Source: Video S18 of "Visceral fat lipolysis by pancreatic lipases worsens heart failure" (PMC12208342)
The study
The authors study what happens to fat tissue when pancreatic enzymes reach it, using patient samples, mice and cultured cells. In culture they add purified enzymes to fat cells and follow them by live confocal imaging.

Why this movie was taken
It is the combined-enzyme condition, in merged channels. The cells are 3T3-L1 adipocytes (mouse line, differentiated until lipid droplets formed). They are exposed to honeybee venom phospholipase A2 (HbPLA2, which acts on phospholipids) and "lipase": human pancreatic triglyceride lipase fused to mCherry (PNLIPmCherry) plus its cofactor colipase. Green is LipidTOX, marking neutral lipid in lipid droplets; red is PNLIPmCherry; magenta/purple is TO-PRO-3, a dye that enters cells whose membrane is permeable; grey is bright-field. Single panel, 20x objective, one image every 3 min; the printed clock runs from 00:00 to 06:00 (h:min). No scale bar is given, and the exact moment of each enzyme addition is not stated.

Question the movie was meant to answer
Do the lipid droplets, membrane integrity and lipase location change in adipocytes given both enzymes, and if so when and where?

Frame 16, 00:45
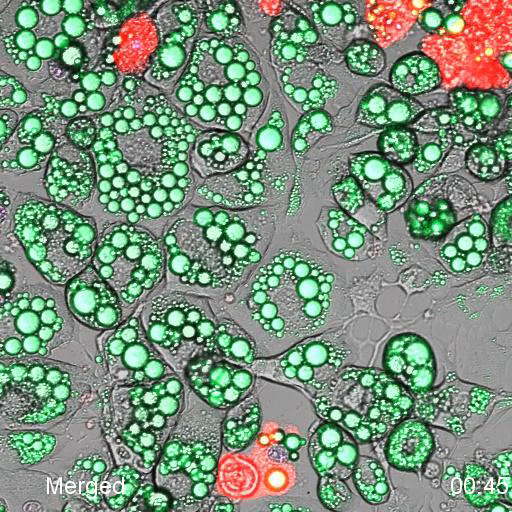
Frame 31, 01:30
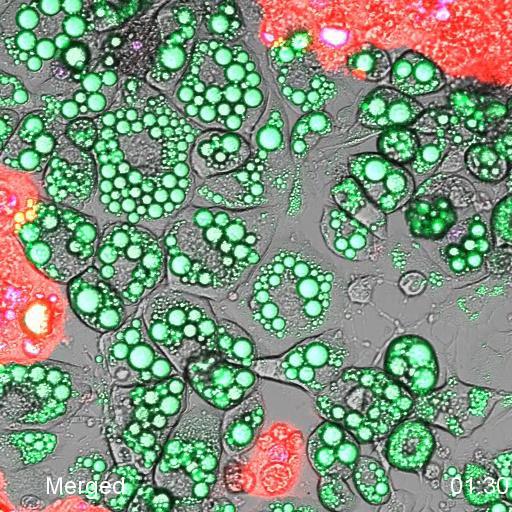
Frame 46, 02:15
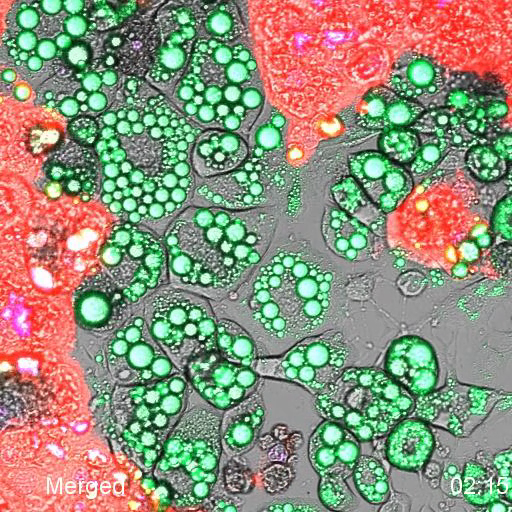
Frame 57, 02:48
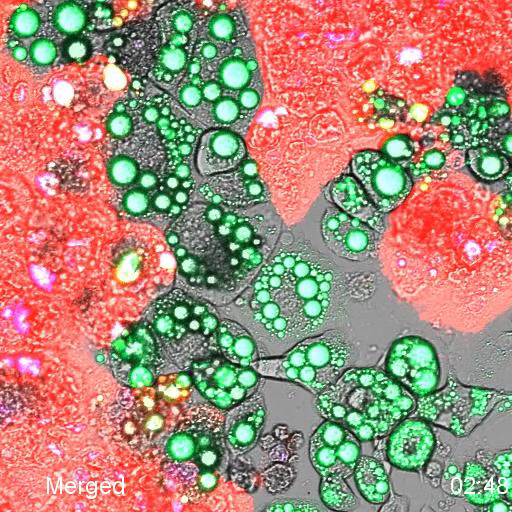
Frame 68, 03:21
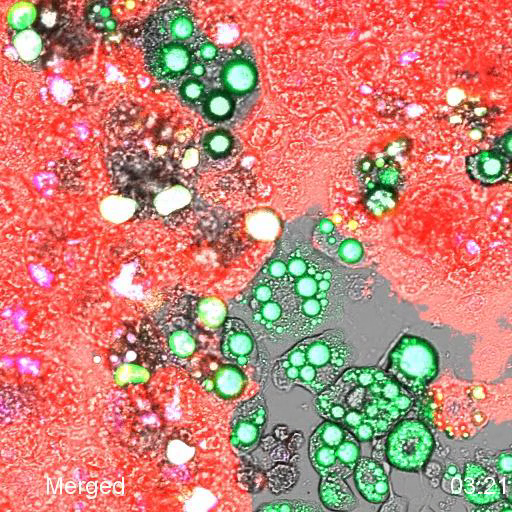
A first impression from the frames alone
Isolated lysis burns out without spreading, while larger lysed zones propagate. Seen: the upper isolated cell fills with lipase by frame 7 and has lost most of it by about frame 21, and adjacent adipocytes stay loaded for well over an hour more. The lower pair is lipase-filled from frames 11-16 and mostly lipase-free by about frame 45; its oval and three-droplet neighbours survive until roughly frames 73 and 86-93, when the main zone reaches them. The edge clusters instead keep their lipase and advance continuously. Inference: spread may need a critical amount of digested fat or retained enzyme, as in nucleation or an excitable medium. If so, small injuries would be self-limiting. The later single-cell focus at frames 41-46 did spread, so the threshold may fall with time as cells are primed.

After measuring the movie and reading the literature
Early dead fat cells lose lipase, stop spreading
In one dish of fat cells given two digestive enzymes, three of three early isolated patches of lipase-filled cells lost their lipase within about one to two hours and the three neighbours tracked kept their fat for hours longer, but patches of similar or smaller size kept growing, so patch size alone does not explain it.

The tests that would settle cause are missing: there is one field of this condition, no controlled lysis of chosen cells, and the lipase channel saturates in the large zones. What follows is a description with an untested mechanism.

When adipocytes meet a phospholipase and a fluorescent pancreatic lipase, death advances as red zones that consume neutral fat. The earliest isolated deaths behave differently. A cell near the upper left fills with lipase by frame 7 and is empty by frame 24, with the medium signal steady over the main fade. A lesion near the lower margin reaches about 6,700 pixels at frame 21 and is below 900 by frame 40. A third, cropped focus at the top border fades too. So 3 of 3 early foci lost lipase, and 3 of 3 measured neighbours kept their fat to frame 70 or later. Drift does not explain it.

The size rule is not supported. The lower lesion began as one cell that ignited a neighbour before stopping. The upper-right zone first appears as a single spot. The later right-hand focus was growing at 2,200-6,000 pixels, smaller than the lesion that died. The upper cell carried TO-PRO-3 from frame 1 and so was permeable before lipase arrived. Fat load fits somewhat better: 12-15% of footprint in the two in-frame extinguished starts, 24-37% in two growing foci. But the pair later overlapped that range, and the left edge zone grew with little visible fat.

Orlistat gives a mixed comparison. Two of 2 isolated, cell-sized, in-frame foci kept their mean lipase signal for the whole movie, yet several lipase-marked areas shrank, and one edge zone and one cluster still grew. Failure to spread therefore does not require loss of lipase. With phospholipase alone, cells became permeable late and scattered, with no zones.

I infer, at about 45%, that undigested fat holds lipase in place and that spread depends on how vulnerable the neighbours have become. The source paper describes rapidly progressive necrosis and endpoint counts; Fig 7, Fig S17 and the passages read do not mention extinguished foci. Ferroptotic trigger waves give the nearest published logic of priming and threshold; contact spread is also known there. Free fatty acids can inhibit pancreatic lipase. Searches found no report of lipase leaving spent adipocytes. A deciding test is laser lysis of one, two or five cells of measured fat load at set times, with unsaturated lipase imaging.

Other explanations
1. Critical-size nucleation or excitable medium (first reader): for, three small foci stopped and large zones grew; against, 6761 px stopped while 2229-6006 px grew, and a single early cell ignited a neighbour. About 15%. A fat-load threshold or one falling with time is not excluded.
2. Already dead or fragile cells passively taking up lipase: for, upper cell TO-PRO-3 positive at f1; against, lower cell A was TO-PRO-3 negative at f1 and its neighbour died next. About 15% overall, likely contributes for the upper cell.
3. Competition for a limited lipase pool, large zones drawing enzyme off small ones: for, fade coincides with zone growth; against or untestable, haze fall is confounded by the offset jump and zones are saturated. About 10%.
4. Chance differences in neighbours and gaps, three foci in one field: for, n is tiny; against, the upper cell abutted fat-loaded cells for about 50 frames. About 10%.
5. Bleaching, focus or display artefact: against, stable drift and background during the fade, patterned fading of the pair from its left side, retained mean signal in 2 isolated orlistat cells; weakness, orlistat laser and display settings are unknown. Under 5%.

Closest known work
Nearest on the system: PMC12208342 (source, opened in passages): lipase entry, droplet loss, orlistat protection. Left as new: early foci lose lipase and stall.
Nearest on the logic: PMC11639682 (opened in passages): ferroptotic trigger waves, bistability, activation threshold, priming, constant speed about 5.5 um/min. Same: spreading lytic death and priming. Differs: ROS, no exogenous lipase; no threshold measured here.
PMC11947162 (opened in passages): ferroptosis spreads through close membrane contact. Same: neighbour dependence. Differs: lipid peroxidation.
PMC9370031 (opened in passages): free oleic and linoleic acids inhibit pancreatic lipase in vitro. Relevant to a spent site; does not show enzyme leaving cells.
PMC3038135 (abstract in search only, not opened): says most classical digestive lipases denature rapidly at the oil/water interface as fatty acids accumulate without colipase and bile salts; colipase is present here.
Three searches for pancreatic-lipase adipocyte death or its spread found nothing closer than the source paper in the openly licensed literature.

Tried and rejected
Critical lesion area as discriminator: overlap. Fat load as clean discriminator: pair at f21-28 and left edge zone do not fit. Medium depletion from the falling haze: confounded by the offset jump. Neighbour droplet coalescence as sublethal effect: visible by eye, not resolved by the radius measure, which fluctuated as much in control cells. Orlistat as clean control: one edge zone still grew 1077 to 17887 px (f41-f121), a cluster grew from about 4000 to 7000 px, and several lipase-marked areas shrank. One of my orlistat boxes ('small') lay off any lipase signal and is uninformative.

